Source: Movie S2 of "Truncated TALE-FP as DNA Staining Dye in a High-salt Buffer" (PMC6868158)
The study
The authors build tTALE-FP, a shortened TALE DNA-binding protein (7-base target TGTCTGT) fused to a fluorescent protein, and test it as a stain for single large DNA molecules, as an alternative to intercalating dyes such as YOYO-1. No cells are filmed; this is purified protein and phage lambda DNA (48.5 kb, full contour length about 16.3 µm).

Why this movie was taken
To watch the protein being applied in real time. Lambda DNA is tethered by one end (biotin-NeutrAvidin) to a PEG-coated coverslip in a flow cell. It had been stained once to find focus, then washed with 150 mM NaCl in TE and with plain TE. Fresh 2 nM tTALE-FP in 1x TE is then loaded. Single widefield fluorescence channel, shown in grey; signal reports tTALE-FP (the text does not say whether eGFP or mCherry). Exposure 100 ms; the related kymogram covers 60 s. No clock or scale bar is visible in the frames supplied, and the movie's exact time span is not stated.

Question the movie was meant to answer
How does fluorescence on the tethered DNA behave over time when the protein is supplied, and does it behave alike along the length of each molecule?

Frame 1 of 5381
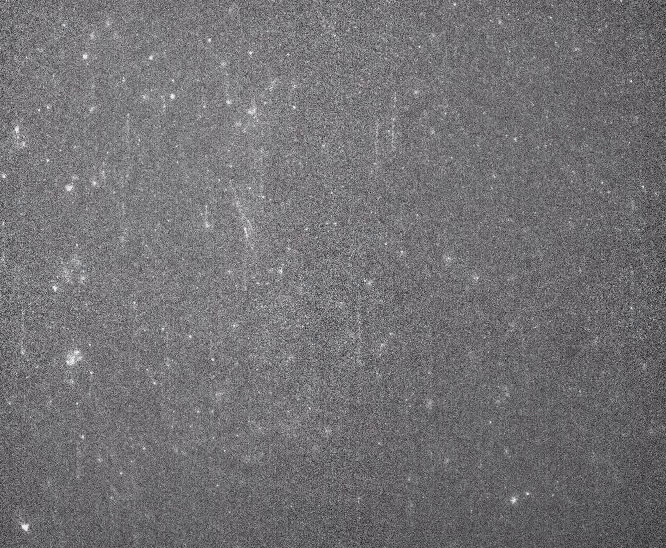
The system is naked lambda DNA, each molecule held to the PEG surface by one biotinylated end and straightened by buffer flow when flow is strong enough, meeting a truncated TALE protein that carries its own fluorophore. TALE repeats wrap along the major groove and read roughly one base each, without intercalating. A given 7-base target should occur by chance only about six times in 48.5 kb, counting both strands. Exact matches alone would therefore give a few dots per molecule, whereas a continuous line would imply that the protein also holds partial matches or binds the backbone electrostatically. Salt weakens such contacts by screening the phosphates, which is presumably why 150 mM NaCl can strip the earlier stain. The experiment asks how 2 nM fresh protein reloads the DNA in low-salt buffer, and whether all stretches fill equally.

At this moment most of the tethered DNA is probably still coiled at its anchor: many soft round spots are scattered over the field, while only a few faint, broken, parallel strands look extended. Flow is therefore probably weak or not yet on. The signal must be residual tTALE-FP or the first new arrivals; one frame cannot separate these. Sharper puncta and irregular clumps are probably protein stuck to the surface or aggregates, and molecules with no bound protein would be invisible.

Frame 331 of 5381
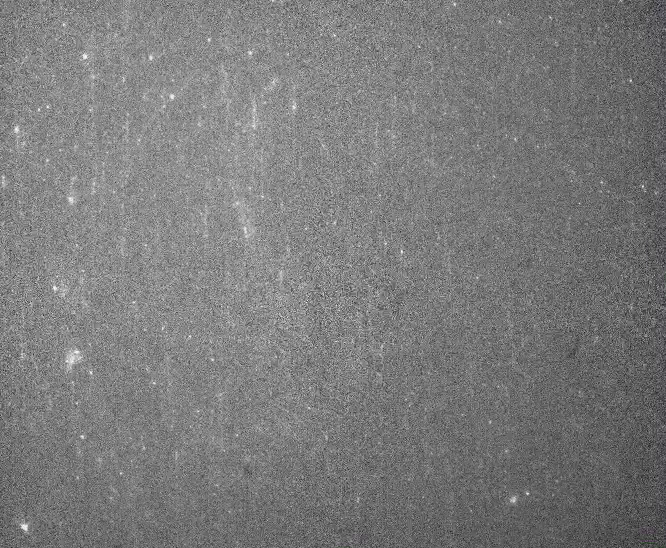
Buffer flow now pulls the coiled DNA out along its length, and it does so abruptly: after holding steady, the round spots across the field collapse together near frame 100, within two or three camera images. Several leave a short line trailing along one axis, and the centre of one large coil jumps about 2 µm downstream and grows a tail. This is what a one-end-tethered coil should do when drag overcomes its entropic recoil: the same bound protein spreads over more DNA, so the bright spot at the anchor dims by about half while a faint line appears beyond it. Because the change is simultaneous in many molecules and the sharp surface puncta stay put, the flow itself most probably switched on or rose here. Each molecule extends away from its anchor in the same direction, which sets the downstream direction for the rest of the movie.

Net loading of tTALE-FP is not yet evident after the stretch: faint parallel strands are more numerous but not clearly brighter. Some of the softening is focus drift. The smoother, higher background could be fresh protein arriving in solution, though display scaling could also cause it.

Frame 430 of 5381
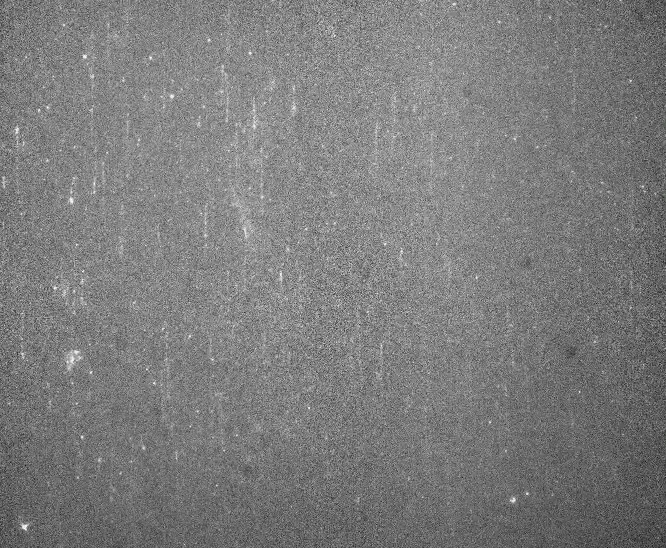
TTALE-FP is probably now accumulating on the tethered DNA. Compared with the previous note, more molecules show as thin, parallel lines and several earlier faint ones stand out clearly, while the fixed surface puncta are no brighter. Selective gain on the DNA is what net binding from 2 nM protein should give. Focus drifts away and returns during the interval, so some of the sharper contrast may be optical, and the gain is still modest.

The loading looks uneven: strands are beaded, with short brighter stretches separated by nearly dark DNA, and a few spots now have a short line attached. Preferred binding sites could produce this, but so could chance at low occupancy, since few proteins have yet landed, or parts of a molecule lying out of focus. DNA that has not fully straightened would also look brighter per length, particularly in the short molecules.

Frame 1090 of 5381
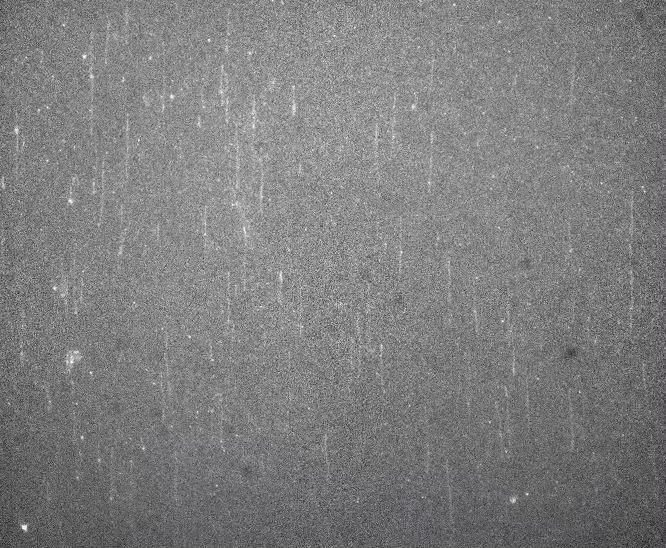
TTALE-FP is now clearly loading onto many tethered molecules, and the change is gradual. Parallel DNA strands emerge where almost nothing showed before, most plainly on the side that was nearly empty: one long molecule there goes from barely detectable to a nearly complete line. The fixed surface puncta stay the same or dim slightly, and the strands persist through small focus changes, so net binding now explains the gain better than refocusing does. The newly visible molecules were probably tethered all along, too sparsely bound to be seen.

Several strands that were short or broken now read as longer, more continuous lines, so part of the earlier beading was probably just low occupancy. About six exact sites could not draw such lines, which favours added binding to partial matches or the backbone in this low-salt buffer. Loading remains uneven, with brighter stretches and spots along some molecules. Sequence preference could cause this, but so could differences in local stretching or height above the surface.

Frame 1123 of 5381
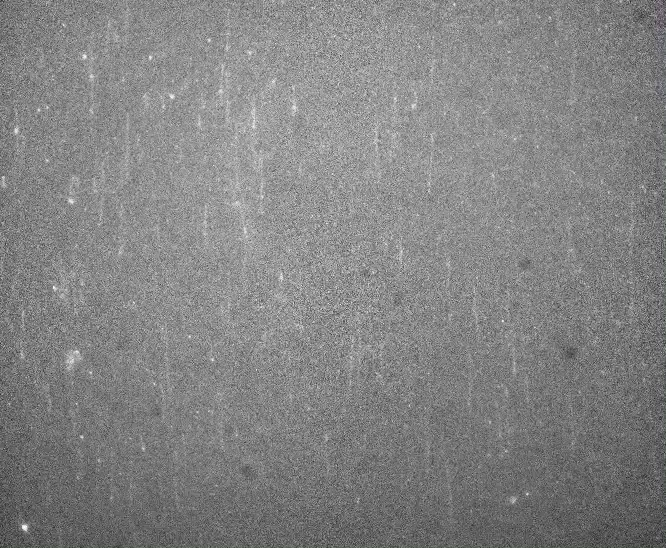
The buffer is visibly flowing along the axis of the stretched DNA, while the DNA's tTALE-FP load shows no clear change. A very bright object, probably a protein aggregate, enters beyond one end of the strands and next appears farther along as a long streak parallel to them, then is gone by the end. Its soft edges suggest it travels above the focused surface. If the streak is motion blur within one 100 ms exposure, the object moved at least four strand lengths, roughly 50 µm, before leaving the field, implying a flow of about half a millimetre per second or more at its height. That supports drag as the force holding the molecules extended, and their free ends point the way the object travelled.

The DNA and puncta dim together only while the object is present and then recover, so this is display rescaling, not unbinding. Many strands now look softer and fainter, as do some points, so slight defocus explains this better than protein loss. The fixed clump stays in place despite the flow, consistent with surface attachment.

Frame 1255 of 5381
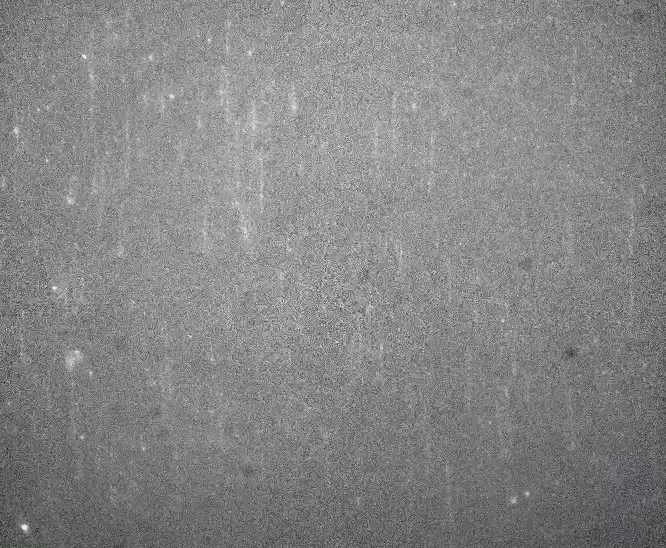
The tTALE-FP load on the DNA shows no net change that I can trust here, because focus shifts more than binding does. Strands become broad and faint in the second half of the interval and many surface puncta soften with them, which points to defocus. Several lines then partly return in the same places, including a short one near the middle of the field, so those molecules evidently stayed tethered, extended and coated.

The recovery is incomplete: many strands in the downstream half remain barely visible although some puncta are sharp again. The DNA may lie slightly above the surface-bound protein, but bleaching or partial loss of protein is not excluded. One long molecule near the far edge, by contrast, now reads as a clearer line, through further loading or a tilted focal plane. The background looks somewhat brighter, perhaps from free protein in solution or display scaling; either would lower the contrast of thinly coated DNA.

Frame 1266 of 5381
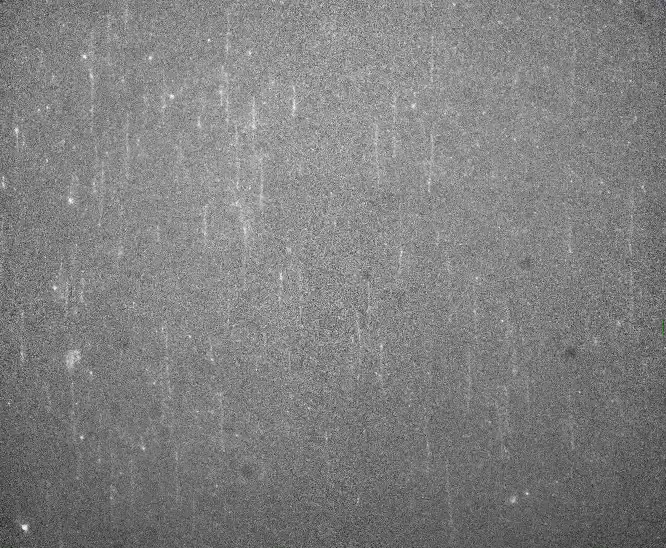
The DNA has kept its tTALE-FP coat, and the return of focus makes it visible again. Within these 11 frames, which span only about one camera image because each image is held for roughly ten frames of the file, broad, faint strands narrow into thin lines and surface puncta tighten with them. Many strands reappear in the downstream half, where I had left bleaching or partial protein loss open. That now looks unlikely as the main cause of the fading, though small losses or gains could be hidden. New binding should not sharpen DNA and fixed puncta together, nor act in a tenth of a second or so, so I would not count this as a burst of loading.

The coat remains uneven in better focus: several molecules carry brighter spots or short segments, some at opposite ends of their visible lines. Defocus alone therefore does not explain the unevenness. Preferred sequences, chance at low occupancy or slacker DNA near the free end could all contribute, and these frames cannot separate them.

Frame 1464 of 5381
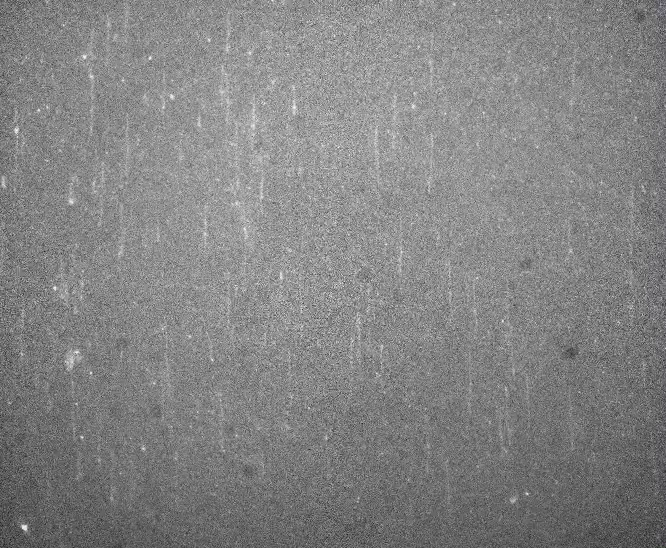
The DNA holds its tTALE-FP coat over this interval, with small local gains at most. Focus is steadier than before, so the comparison is fairer: most parallel strands keep their places and approximate lengths, and the fixed puncta barely change. The short segment near the middle of the field gains a longer faint line and largely keeps it, and a neighbouring strand becomes easier to follow, probably through a few more proteins landing on sparsely coated stretches. Some downstream strands fade, however, so I see no field-wide rise.

Binding may be approaching balance with release, or slow loading may be offset by bleaching; total intensity cannot separate these.

The unevenness is partly stable. Some bright segments recur at the same positions on their molecules, which fits preferred sites better than chance landings that turn over quickly, although long-lived chance binding or local DNA slack remains possible. Other beads come and go within the noise.

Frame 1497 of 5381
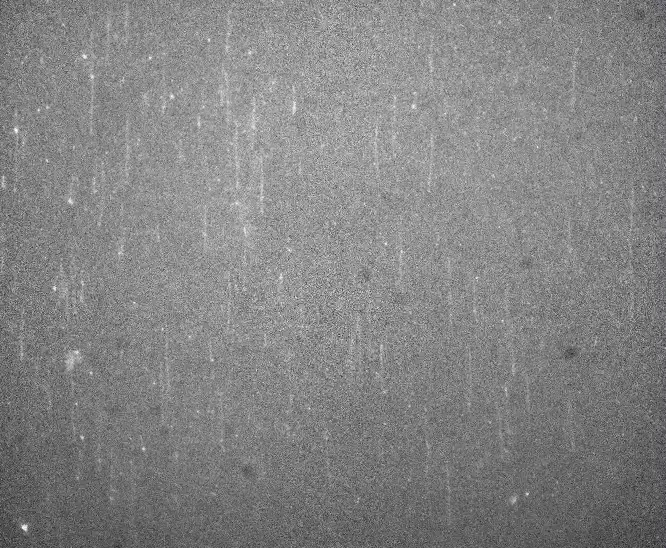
The DNA keeps most of its tTALE-FP, and a few molecules become easier to follow without a general rise in loading. One strand near the far edge, barely visible before, becomes a readable line and stays so; another, among the dense strands on the opposite side, also fills in late. A few proteins landing on sparsely coated DNA could do this, but so could thermal bending that brings a stretch into focus. Neighbouring strands weaken, so there is no net trend.

Midway, a broad glow lies over the central DNA and then fades. Its lack of outline suggests fluorescent material well above the surface, perhaps a large aggregate or concentrated protein, although uneven illumination is possible. No lasting brightening of the DNA beneath it follows.

The short segment near mid-field disappears under that glow and returns fainter, so the lasting gain I assigned it in the last note is doubtful. Local protein loss, DNA motion and reduced contrast remain possible.

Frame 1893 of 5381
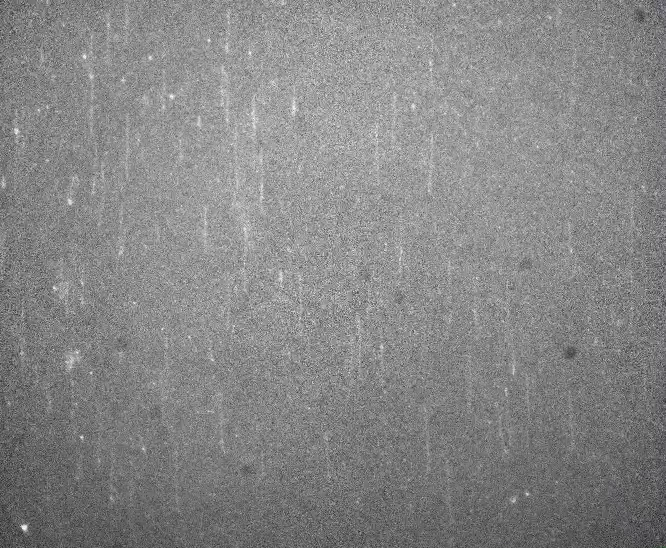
TTALE-FP is probably still slowly filling in the sparsely coated molecules downstream of the densest group, where binding had been hardest to see. Several strands there emerge from near-background over roughly the first third of the interval, then mostly hold their positions, though some soften again by the end. Some nearby surface puncta stay level or dim slightly, so the gain is more than a shared focus change; bleaching could explain the dimming, while fresh protein from solution would keep renewing the DNA stain. DNA settling closer to focus remains possible.

Loading is not rising everywhere: molecules near the far edge are readable for most of the interval, then fade together at the end. That shared timing suggests focus or contrast rather than many independent unbinding events. A few strands again show brighter spots at their downstream ends, where preferred sites or slacker DNA near the free end could both contribute.

The short mid-field segment recovers, so the lasting protein loss I left open there is unlikely.

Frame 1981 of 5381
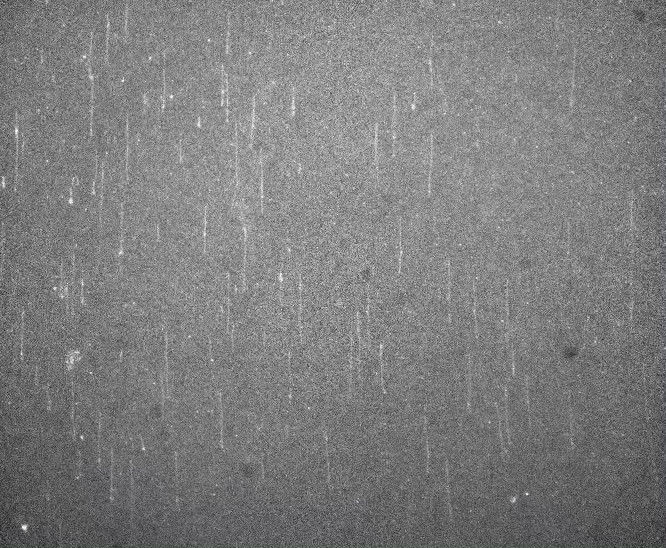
The tethered lambda DNA now shows its most complete tTALE-FP coat so far, probably because slow loading coincides with better focus on the DNA. Strands firm up gradually, then sharpen late across the whole field. The fixed clump turns crisper and the puncta shrink at the same time, so focus explains much of that last step. Molecules near the far edge return in place, supporting my reading that their earlier shared fading was optical rather than unbinding.

Many isolated strands now read as thin lines of similar length, as expected for identical molecules under one flow. Their near-continuous coat again argues for binding well beyond the few exact sites. Brighter spots persist near some downstream ends, so loading or DNA slack still varies along the molecule.

Early on, a broad glow elongated along the flow axis crosses the field and vanishes, probably another aggregate passing well above the surface. Strands far from its path brighten too, so it need not have supplied the protein.

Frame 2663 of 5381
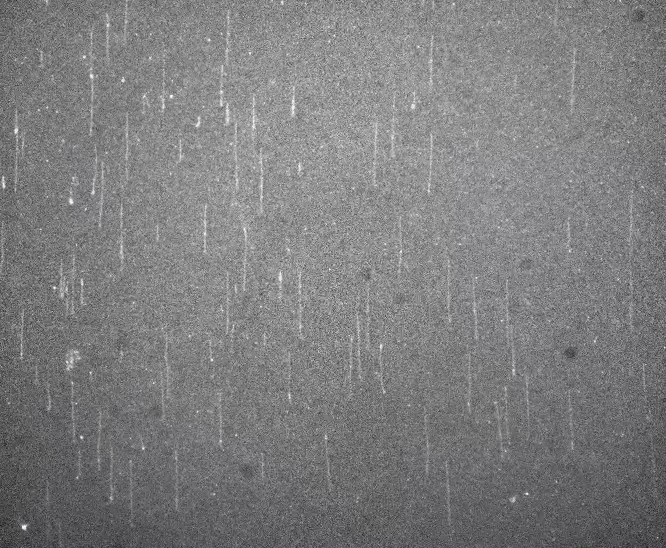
TTALE-FP continues to load onto the thinly coated DNA, and this time steadier focus makes binding the better explanation. Strands across the field brighten by roughly a tenth to a fifth at nearly constant sharpness. Near the far edge, a broken line fills into a nearly continuous one and a short neighbour becomes distinct. The gain accumulates fairly steadily through the interval, with flicker, so there is no clear slowdown yet. The fixed puncta stay level or dim slightly, so bleaching may be outrun on DNA by newly arriving protein, though slight focus changes could still contribute.

Upstream, middle and downstream thirds of the molecules gain together, which fits protein landing from solution all along the DNA rather than spreading from the anchor or the free end.

The far-edge line is about twice as long as most strands, so what I called one long molecule may be two lambda DNAs, either joined through their cohesive ends or simply tethered in line.

Brighter downstream ends and beads persist on several molecules while their dim stretches fill in; one short molecule's end bead fades and then returns. Longer exposure to protein therefore has not made the coat uniform, which weakens chance at low occupancy as the sole cause; preferred sites or slack DNA remain possible.

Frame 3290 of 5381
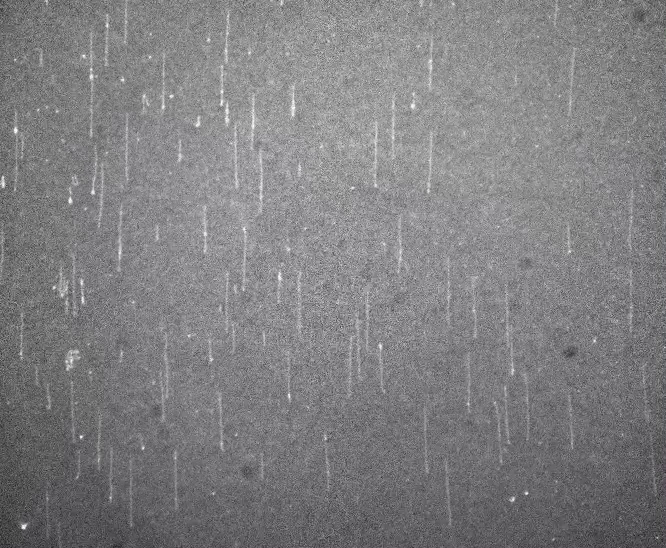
TTALE-FP is still slowly filling in the DNA, upstream and downstream molecules gaining by a similar fraction, about a fifth. Several strands go from grainy to nearly continuous lines, and the rise flattens only near the end of the interval. Many tiny surface puncta fade meanwhile. Bleaching or release of stuck protein could explain their loss, but so could focus settling slightly above the surface, nearer the DNA, which would also help the strands; a steady gain in each strand's total signal says that binding contributes as well.

Strand lengths barely change as the coat thickens, so binding neither visibly compacts nor lengthens the DNA; intercalators such as YOYO-1 are known to lengthen it.

Some strands now look smoother, so low occupancy explains more of their beading than my last note allowed. Bright spots persist on most others, but one downstream-end bead fades late while its strand stays, so at least some beads are not permanent. Slack or preferred sites remain possible. The long far-edge line now shows a dim gap between two segments of ordinary strand length, favouring two molecules tethered in line, though a poorly bound stretch could look similar.

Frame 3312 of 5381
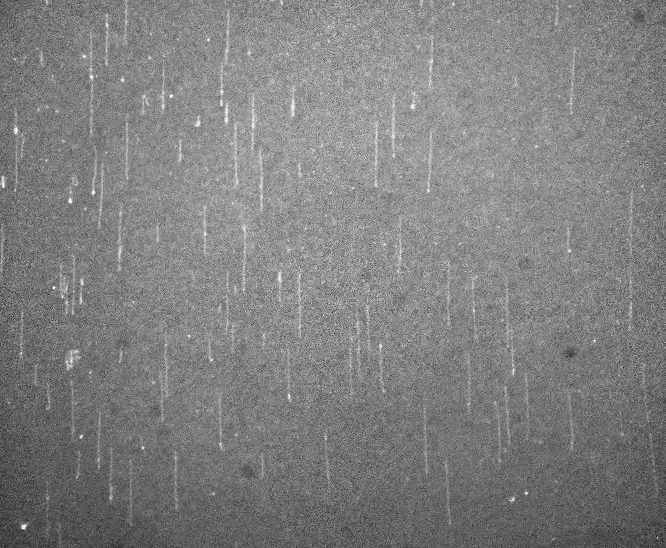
The tethered DNA keeps its tTALE-FP coat unchanged over these 22 frames, which cover only two or three camera images, a few tenths of a second, so no loading could be expected. Strand lengths, brighter downstream ends and fixed puncta match before and after, and slight differences in individual lines are within flicker.

Meanwhile, a broad glow spans the whole field along the flow axis and has gone by the next view. It is probably a bright protein aggregate carried well above the focused surface and smeared during the exposure. If so, it moved at least about a millimetre per second; the earlier streak gave only a lower bound too, but a faster speed farther from the wall is what channel flow predicts. The DNA beneath shows no lasting gain, so passing aggregates are not visibly loading it.

Just afterwards, a faint slanted streak appears beside the downstream cluster and then vanishes. It could be a free DNA end swinging sideways before drag realigns it, or passing material.

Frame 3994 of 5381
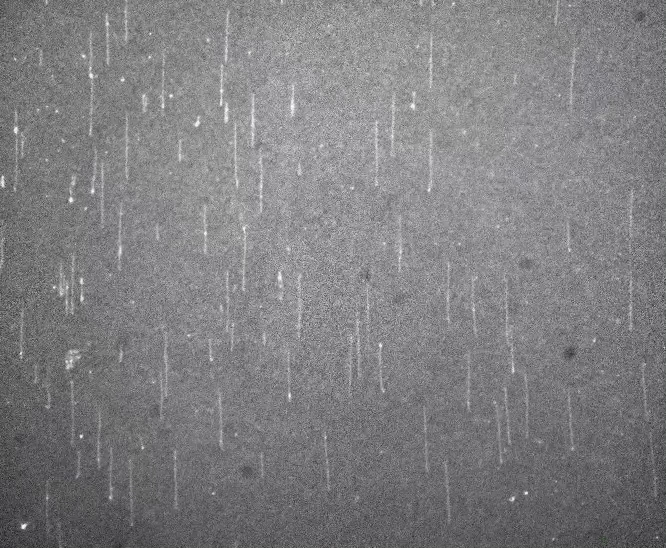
The tTALE-FP coat on the tethered DNA has reached a plateau. Over 682 frames, some 70 camera images or roughly 7 to 8 s, total signal per strand changes by only a few percent and molecules keep their positions and lengths. Arriving protein may now roughly balance release and bleaching. Alternatively, exchange may simply be slow: fixed puncta mostly persist too, so this steadiness does not prove turnover.

Most of the uneven pattern is equally stable: each molecule keeps its own sequence of bright and dim stretches. Bright spots lie at the downstream end of some molecules, partway along others, and near the upstream end of at least one. If every molecule is tethered by the same end, exact sites should recur at matching distances from it; no such shared pattern appears when full-length molecules are compared, so preferred sites alone fit poorly. One downstream molecule shows something else late in the interval: its bright bead moves about a tenth of the strand length and ends at the very tip. A fixed binding site would not travel like that, so this bead is more likely a fold of DNA or a cluster near the free end. Small aggregates or surface contacts could add other spots.

One short bright molecule briefly looks two-legged, possibly a DNA loop held at two points and fluctuating in the flow.

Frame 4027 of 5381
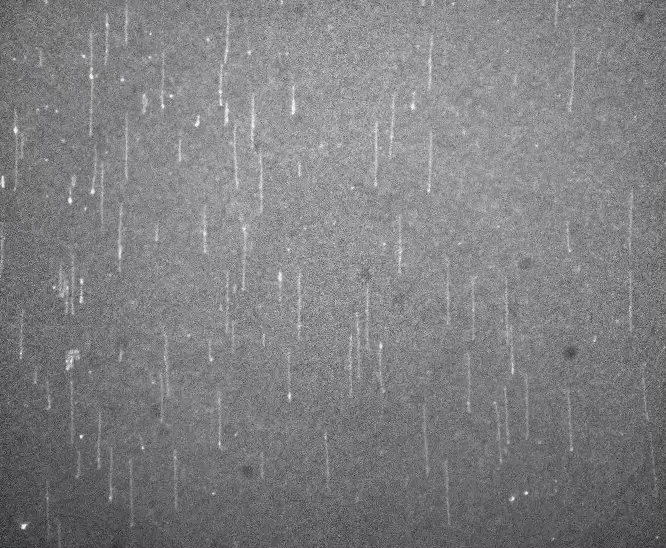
The tethered DNA keeps its tTALE-FP coat essentially unchanged over these 33 frames, three or four camera images, so a fraction of a second. Strand lengths, the brighter spots and the dim gap in the long far-edge line all persist, as expected near the plateau. An interval this short cannot reveal slow exchange between bound and free protein.

What does vary is the DNA's shape. Several molecules bend or tilt by a small amount and partly return, while the surface puncta stay fixed, so stage drift is not the cause. This is probably thermal motion, or small changes in flow, acting on flexible DNA under tension. It suggests that much of the coated DNA remains free in solution rather than stuck along the surface.

The short molecule that looked two-legged now reads as a bright spot with one faint trailing line. The loop I suggested is therefore doubtful: DNA fluctuating during the exposure, or noise, could have produced the second leg.

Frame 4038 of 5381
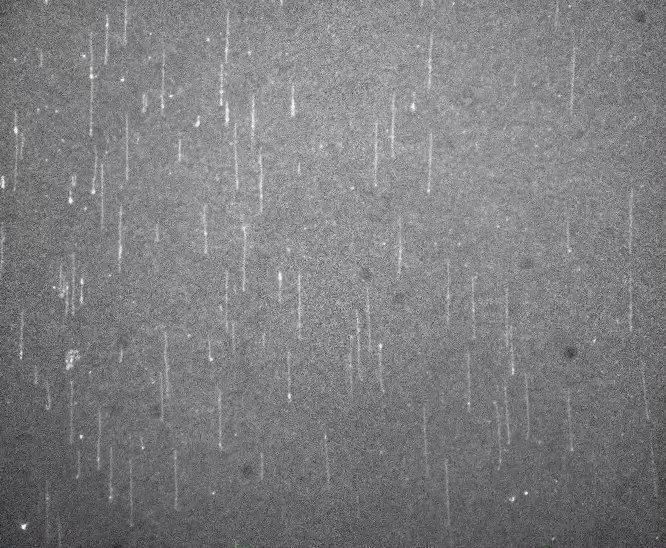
The DNA keeps its tTALE-FP coat, with no gain or loss beyond flicker over these 11 frames, which amount to about one step between camera images, roughly a tenth of a second. Bright downstream spots, the fixed clump and the puncta all persist.

The molecules still fluctuate in shape, and mostly at one end. An upstream strand toward the far edge starts with its downstream tip bent sideways and is nearly straight in the next image; a tilted neighbour nearer the middle also straightens. In both, the upstream end barely moves while the tip shifts. That is what one-end tethering predicts: tension from drag is highest at the anchor and falls toward the free end, so thermal kicks displace the tip most. Recovery between successive images fits lambda DNA's known relaxation time, of order 0.1 s in watery buffer, although brief flow disturbances could contribute. At least these tips are therefore not stuck to the surface, despite their protein load.

